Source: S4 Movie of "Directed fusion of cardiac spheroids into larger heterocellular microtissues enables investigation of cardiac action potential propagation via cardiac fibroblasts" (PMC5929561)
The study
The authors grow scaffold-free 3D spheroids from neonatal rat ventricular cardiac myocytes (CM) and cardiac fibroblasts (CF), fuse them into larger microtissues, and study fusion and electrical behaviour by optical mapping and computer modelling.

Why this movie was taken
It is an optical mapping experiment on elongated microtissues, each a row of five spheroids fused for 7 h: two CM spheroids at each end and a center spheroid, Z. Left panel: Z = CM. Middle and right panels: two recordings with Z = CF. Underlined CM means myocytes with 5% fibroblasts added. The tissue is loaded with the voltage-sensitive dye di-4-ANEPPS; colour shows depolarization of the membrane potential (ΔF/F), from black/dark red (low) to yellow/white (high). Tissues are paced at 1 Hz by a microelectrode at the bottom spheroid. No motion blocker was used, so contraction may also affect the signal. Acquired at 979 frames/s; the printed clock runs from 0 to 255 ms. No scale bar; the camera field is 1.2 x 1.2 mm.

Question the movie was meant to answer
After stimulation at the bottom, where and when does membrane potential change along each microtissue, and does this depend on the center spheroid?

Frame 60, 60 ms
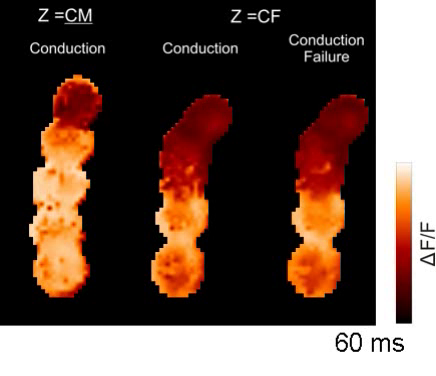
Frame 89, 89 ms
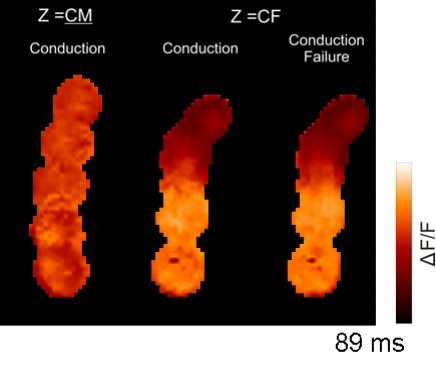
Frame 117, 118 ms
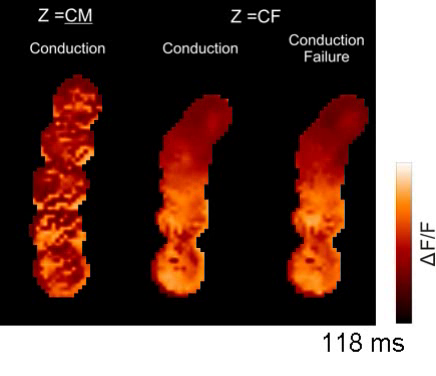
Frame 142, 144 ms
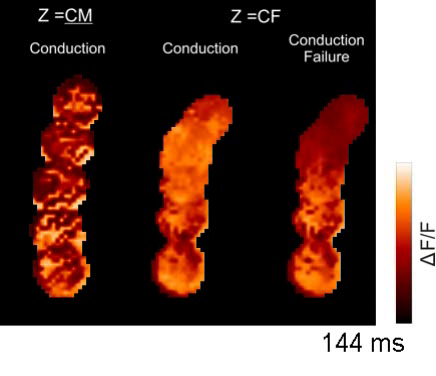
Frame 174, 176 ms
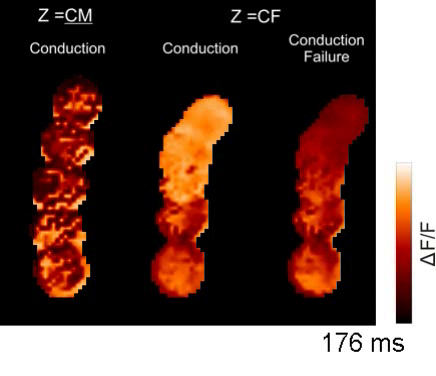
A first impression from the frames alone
The far muscle starts its decisive rise while its only visible source is already weakening. Seen: the center's graded depolarization nearly stops advancing by about 89 ms, and the near myocytes dim from about 109 ms. The far half departs from the failing beat only at about 125-130 ms, then fires at 141-147 ms. Established: in a simple passive cable, distal voltage should level off or fall soon after a fading source. Inference: something regenerative but slow, near the far junction, may carry the last step. Candidates are a small fibroblast sodium current, a slow calcium or pacemaker-like current in the far myocytes, or a few myocytes mixed into the border. Motion in the near muscle could make the source look weaker than it is.

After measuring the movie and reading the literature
Far heart muscle fires as near muscle fades
In one recorded beat that crossed a ball of fibroblasts, the far muscle crept slowly upward and fired about 90 ms later, when the near muscle had lost half its signal; the source paper already plots and simulates this, and its cause was not tested here.

Does far heart muscle start its decisive rise while the muscle driving it already fades, and does that need anything unusual? The tests that would settle the cause (motion block, sodium, calcium or pacemaker block) cannot be run on a movie, and no other experimental movie has a fibroblast centre. What follows rests on 1 conducting and 1 failing beat.

Seen: in the conducting beat near spheroid #2 peaks at 66 ms and keeps 62% of its early peak at 125 ms and 50% at 141 ms. The centre is flat from about 80 to 130 ms. Far muscle creeps up throughout, departs from the failing beat at 125-133 ms, and half-rises at 143-144 ms. Two details of the first reading change: the near muscle dims from 66 ms, not 109, and the far side of the centre, which feeds the far muscle, is not dimming in this beat. Motion grows from about 100 ms, so late near-muscle levels are uncertain.

The premise that passive far voltage should soon fall does not hold here. In the failing beat the far muscle rises to about 122 ms and stays up. In 5 of 5 passive cables fitted to that beat the far muscle peaks at 126-181 ms. The slow foot is plausibly ordinary charging of a large coupled sink.

The last step does exceed passive prediction in 5 of 5 cables (0.072-0.084 against 0.179 at 138 ms), so some inward current or change between beats is needed. Which one is untested. A reduced model with passive fibroblasts can fire at 137-150 ms, but in only 7-8 of 162 parameter sets, with 1 also matching the foot; and 0 of 162 tell the two beats apart. It shows that fibroblast sodium is not strictly required, no more.

Going against simple charging, the far third of the centre lies above all 5 cables at 110 ms, before the far muscle departs. The cables fit this region poorly even in the failing beat, and motion may have stepped the failing trace, so an early border current is possible but weakly supported.

The source paper already plots the main pattern. Fig 7D/F shows the foot and faded near muscle. In S3A the second upstroke begins when near traces have lost more than half their rise; S3B reproduces it. In S5 the near side has fallen from +17 to -10 mV when the far side fires. The text credits fibroblast sodium current, with caution. Long delays across inexcitable inserts or weak links, with a part for calcium current, are published.

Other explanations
1. Small fibroblast sodium or other inward current holding the centre up (about 40% as a contributor). For: authors' model crosses at gNa 0.6, not 0; SCN2A message present; far third of the centre is above passive prediction at 110 ms in 5 of 5 cables. Against: no block experiment; far muscle already rising can hold the centre up; published models cross inexcitable inserts.

2. L-type calcium current in far myocytes (about 50% as a contributor). For: 100 ms modelled delays between strands are sensitive to calcium block (PMC6131618). Against: untested here.

3. Far muscle pacing itself by chance (about 7%). For: the 20%-rise map is patchy. Against: departure is first seen on the centre side; similar delays in 24 tissues.

4. Motion making the source look weaker (about 15% as main cause). For: no motion blocker; fine-scale roughness of #2 grows from about 100 ms. Against: dimming starts at 66 ms while roughness is falling; Figs 7F and S3A show smooth decay; the simulated source also falls.

5. Myocytes mixed into the border (cannot tell). Fig 6 shows a mixed but still distinct CM-CF pair at 7 h; the paper's model finds spread borders can help crossing (Fig 9D/E). No border image exists for this tissue.

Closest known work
Nearest: PMC5929561 (source, opened): same experiment, traces and simulations. Left as new: only the paired comparison of the far third of the centre in one conducting and one failing beat.

- PMC6131618, Zhao 2018 (opened in passages): weakly linked atrial strands in a model; 100 ms delay, almost simultaneous activation of the unpaced strand, electrotonic hump in the source, sensitivity to sodium and calcium block. Differs: no fibroblasts.
- PMC5081362, Jousset 2016 (opened): modelled inexcitable myofibroblast inserts; delays up to 67-71 ms at 1.2 mm, block when longer; uses stronger L-type calcium current for long delays; cites Gaudesius 2003 (300 um inserts, not opened). Differs: strands, no comparison with source repolarization.
- PMC4886689, Mahoney 2016 (opened in passages): passive spread across scar in intact mouse heart.
- PMC12909674, review 2025 (opened in passages): non-myocytes passively bridging myocytes.
- PMC7113375 (search result only): capacitive load of non-excitable cells.

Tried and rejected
- My first use of the reduced model ('often fires this late') was too strong: only 7-8 of 162 sets fire at 137-150 ms and 1 also matches the foot. Narrowed.
- The reduced model does not separate the two beats (0 of 162).
- Cable time constants are not interpreted; fits disagree. With all optical gains fixed at 1 the fit is worse (rms 0.016 against 0.008).
- S1 intensity trace: the automatic mask took background; discarded.
- S5 centre and far levels by colour fell on transparent background and were dropped; only near-side values kept. Two attempts failed.
- No early focus in far muscle is claimed: half-rise is nearly flat, 20% map patchy.

